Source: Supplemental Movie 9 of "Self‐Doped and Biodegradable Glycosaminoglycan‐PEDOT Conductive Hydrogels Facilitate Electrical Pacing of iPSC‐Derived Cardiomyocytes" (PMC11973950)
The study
The authors make hydrogels from glycosaminoglycans carrying side chains of the conducting polymer PEDOT, and test their mechanical and electrical properties, their use with cardiomyocytes, and injection into rat hearts.

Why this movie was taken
It is one of a set comparing hydrogels and electrode layouts, with and without stimulation. A monolayer of cardiomyocytes from the human GCaMP-WTC-11 iPSC line sits on a HepK-PEDOT ION hydrogel (heparin-PEDOT re-protonated on an ion exchange column; for cell work such polymers were then neutralised). Green is the calcium reporter. Two platinum wires lie in the gel (horizontal configuration); listed stimulation is 20 ms pulses, 4.5 V, 1 Hz. Widefield fluorescence, single panel, Tyrode buffer, 37 °C. Methods give 60 s recordings; this file's frame interval and scale are not stated. The file number (s008) does not match the movie number, so identification rests on the caption.

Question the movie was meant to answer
How does calcium fluorescence in the monolayer behave over time during electrical stimulation, and is it alike across the field?

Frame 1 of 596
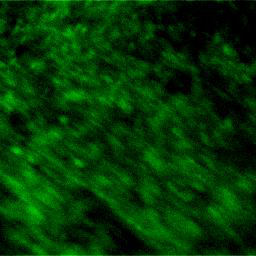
These human iPSC-derived cardiomyocytes form a sheet on a heparin-PEDOT hydrogel and carry GCaMP, a cytosolic protein that brightens when it binds calcium. In cardiomyocytes generally, depolarisation opens L-type calcium channels, the incoming calcium releases more from the sarcoplasmic reticulum through ryanodine receptors, and the rise drives contraction. SERCA and the sodium-calcium exchanger then clear it. Gap junctions pass the depolarisation between neighbours, so a well-coupled sheet should flash nearly together, or as a wave too fast to resolve. iPSC-derived cells often also beat on their own, so a response at 1 Hz would suggest that the pulses from the platinum wires capture the tissue, but could not by itself exclude a similar intrinsic rate.

Here the GCaMP signal is modest and spread across most of the sheet. One frame cannot say whether the cells are in diastole, starting a transient or finishing one. Many cells look elongated along one oblique direction, most clearly in the lower half, but the same field recorded without stimulation shows more compact cells with almost no shared direction. Part of this alignment is therefore probably optical blur, and it is weak ground for a preferred conduction axis. Scattered brighter cells may hold more calcium, express more reporter or lie thicker. Dark gaps, largest at the upper right, probably lack cells or lie out of focus, and could interrupt coupling.

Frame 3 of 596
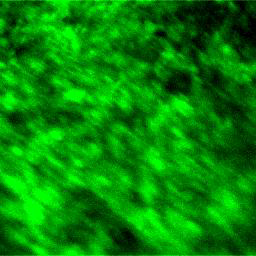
The cardiomyocytes fire a calcium transient together: cytosolic calcium climbs across the whole sheet, with most of the GCaMP rise in the first frame step and a smaller further rise in the next. If the 596 frames span the stated 60 s, each step is about 0.1 s, which suits channel-triggered release from the sarcoplasmic reticulum, slightly smoothed by GCaMP's own kinetics. No wavefront crosses the field, so the cells are either well coupled or excited at once by the pulse; one beat cannot show whether it was paced or spontaneous.

The first frame held about two fifths of the present GCaMP level, so it could have been diastole or a moment when the upstroke had already begun. The gain is uneven: a cell below the round gap goes from ordinary to among the brightest, while a few small, initially bright cells hardly change, perhaps holding high calcium or not being excited with the rest. This argues against a simple lamp change. The round gap stays dark, whereas parts of the upper-right area brighten and so probably contain dim cells, although widefield blur may contribute.

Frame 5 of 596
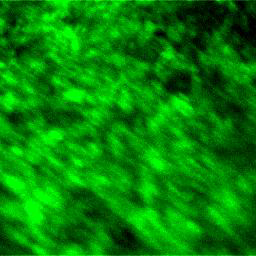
The cardiomyocytes have passed the peak of this calcium transient and are starting to clear calcium. GCaMP stays near its plateau for one frame, then dims modestly across much of the sheet, so the fall begins far more slowly than the rise. That asymmetry fits a brief release through ryanodine receptors followed by slower removal, probably mostly by SERCA with help from the sodium-calcium exchanger, although GCaMP's own slow calcium release also stretches the decay.

The decline is shared across the field with no visible wave, but its size varies: small cells beside the upper-right gaps and part of the dense lower-left cluster lose signal clearly, while other bright cells barely change. Bright patches that remain saturated could hide part of their own decline. Some cells also shift or blur slightly against the stationary gaps, possibly from contraction, but the movement is too small to be sure. Nothing here yet separates paced from spontaneous beating.

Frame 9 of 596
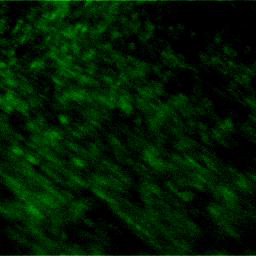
The cardiomyocytes now clear most of the calcium from this beat, and cytosolic calcium falls together across the sheet. GCaMP drops steeply over the first two or three steps, then more slowly, as expected when removal by SERCA and the sodium-calcium exchanger slows as calcium runs down; the reporter's own unbinding probably lengthens this tail. On the assumed 0.1 s step, the main fall takes about 0.3 to 0.4 s. No clearing front crosses the field, and no new beat interrupts the decay.

The upper-right region and the cells around the round gap become almost dark, while the left side and a few compact cells stay brighter. Higher resting calcium, more reporter or greater thickness could explain this, so it need not mean slower clearance. A small cell left of centre does the opposite of its neighbours: after fading near the sheet's peak, it brightens again in frame 8 while the sheet loses more than half its signal. Its own signal rises, so it is not simply unmasked; it may be firing a transient out of step, or moving back into focus as the sheet relaxes. Pacing remains unresolved until the next beat gives an interval.

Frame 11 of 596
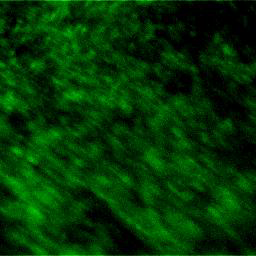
The cardiomyocytes fire a second calcium transient after clearing a little more calcium, so the sheet completes its first full visible cycle. GCaMP falls to its lowest level yet in frame 10, then jumps across the field within one step, again with no resolved wavefront. The level and pattern nearly match frame 1, so frame 1 had already caught the first upstroke and one cycle lasts about 10 frames. On the assumed 0.1 s step that is 1.0 s, compatible with 1:1 capture at 1 Hz, but one interval cannot exclude a similar intrinsic rhythm.

The gain is strongest in the lower-left cells and the elongated cells beside the lower gap. The round gap stays dark while cells around it brighten, so it probably lacks cells. The small cell left of centre dims again just as its neighbours rise. At the same stage of the previous beat, in frame 1, it was bright, so movement or focus tied to the beat does not explain it; it is probably cycling calcium on its own, slightly faster clock. A compact cell below it also fades a little.

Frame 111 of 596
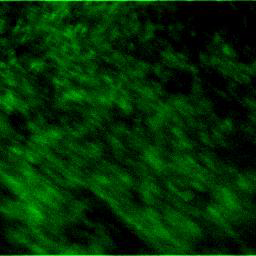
The cardiomyocytes have answered at every 10-frame step since the last note, without a missed or extra sheet-wide beat, and are again about a quarter of the way up a calcium upstroke. The timing of the half-rise wanders by only about 0.02 frame over these ten cycles. On the assumed 0.1 s step this is very close to 1 Hz, so capture by the pulses is now more likely, but a steady intrinsic rhythm remains possible because no stimulus marker is shown.

Each beat also keeps its shape: calcium rises over about three steps, stays near its peak for a frame or two, and falls to a dim diastolic level before the next beat. SERCA and the exchanger therefore probably keep pace, with no sign of calcium build-up; the slow fade of peaks and troughs suits bleaching. The sheet still fires without a visible wave, and the same regional differences persist.

Two cells do not obey the sheet. The small cell left of centre continues to pulse about every 0.75 s. A compact cell in the lower right flares at about frames 16 to 19, while all its neighbours are relaxing, and again just ahead of the beat at frame 61. Neither spreads, so these cells are probably poorly coupled, by gap junctions or by type.

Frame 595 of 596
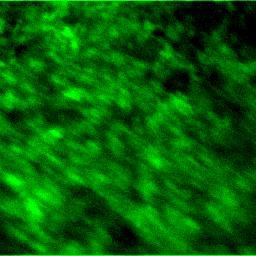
The cardiomyocytes beat as one sheet at the end, just past the calcium peak, but they have not answered every cycle on the way. They kept 1:1 until the beat at frame 231, then skipped 11 cycles between frames 241 and 471, mostly responding to every second one, with consecutive pairs at 251/261, 421/431 and 451/461. Regular beating returned from frame 481. Every beat stayed on the same 10-frame grid, so an outside clock, most likely the stimulator, kept time while capture failed.

The upstroke came slightly later, or rose more slowly, in the beats before the first failure: the half-rise moved by about 0.2 frame, roughly 20 ms, between frames 111 and 231. After a 2 s pause it came early, and the next beat 1 s later came late again, often before another failure. This fits excitability that had not fully recovered at 1 s more than pulses simply left out. In hiPSC-derived cardiomyocytes generally, sodium current availability falls with shorter cycles and depolarised membranes [PMC10751953], a possible cause not tested here. Transients after a pause were about 4 to 8% brighter than the next beat, perhaps from fuller sarcoplasmic reticulum stores or better reporter recovery.

The skips were shared across the sheet. The small cell left of centre kept pulsing through them, and the compact lower-right cell flared alone near frame 310, so both run independently. In the final beat GCaMP peaks in frame 594 and is falling in 595. Diastole stays low, without overload, and the modest loss of peak brightness suits bleaching.

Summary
Each sheet-wide beat is a shared calcium transient in these coupled or simultaneously excited cardiomyocytes. Depolarisation presumably opens L-type channels and triggers sarcoplasmic reticulum release; SERCA and the sodium-calcium exchanger then clear the calcium. GCaMP rises over about three frames, stays near its peak for a frame or two, and falls mostly over the next four. If 596 frames span 60 s, each frame is 0.1 s.

The sheet fires 49 times in 60 ten-frame cycles (about 1 Hz). It answers every cycle up to the beat at frame 231 (23 s), skips 11 cycles between frames 241 and 471, mostly responding to every second one, and is regular again from frame 481 (48 s). Every beat stays on the original grid, so a clock outside these cells kept time, most likely the stimulator with intermittent capture. Calcium returns to a low diastolic level throughout, without evident overload; the slow fade is probably bleaching, since the unstimulated recording fades too.

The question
Largely answered. Calcium rises and falls at about 1 Hz, 1:1 early and late and mostly 2:1 between. The companion unstimulated movie shows the same field, slightly shifted, beating by itself about every 24 frames (2.4 s). The 1 Hz rhythm is therefore not this tissue's own rate in that recording, which strongly supports pacing, although no stimulus marker is shown and the order of the two recordings is unknown.

Across the field, both beats and skips are shared. The half-rise agrees within about 0.4 frame (40 ms) in most regions; lower regions seem slightly ahead of the upper right, but this follows brightness, so it is not evidence of a wave. Conduction faster than the frame step would be missed. Amplitude is uneven: cells below the round gap swing strongly, while the upper right stays dim. At least two small cells do not follow the sheet.

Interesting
First, the half-rise comes progressively later before the first skip (about 20 ms over frames 111 to 231), early after each 2 s pause, and late in the next beat 1 s later. Incomplete recovery of excitability near capture threshold, or failing conduction from a distant site, fits this better than omitted pulses. In hiPSC-derived cardiomyocytes sodium current availability falls with shorter cycles and depolarised membranes [PMC10751953], but voltage is not reported here. Recording pulses and membrane voltage, and varying amplitude and rate, would separate these.

Second, no escape beat appears in the 2 s gaps. None need be expected: the unstimulated interval of about 2.4 s is longer, so suppression by pacing is not required. Transients after a 2 s gap are about 4 to 8% brighter than the next beat, which could mean fuller sarcoplasmic reticulum stores, though reporter kinetics could contribute. Switching stimulation off, and caffeine release after long and short intervals, would test both points.

Third, one small cell left of centre pulses about every 0.76 s (range 0.5 to 1.1 s) with no fixed relation to the sheet, including through the skipped beats. A compact lower-right cell flares 12 times at irregular gaps of about 2 to 10 s, once in a skipped cycle, and also fires alone in the unstimulated movie. Their neighbours do not follow, so they are probably poorly coupled myocytes or non-myocytes. Troponin and connexin 43 staining, with dye transfer, would help.

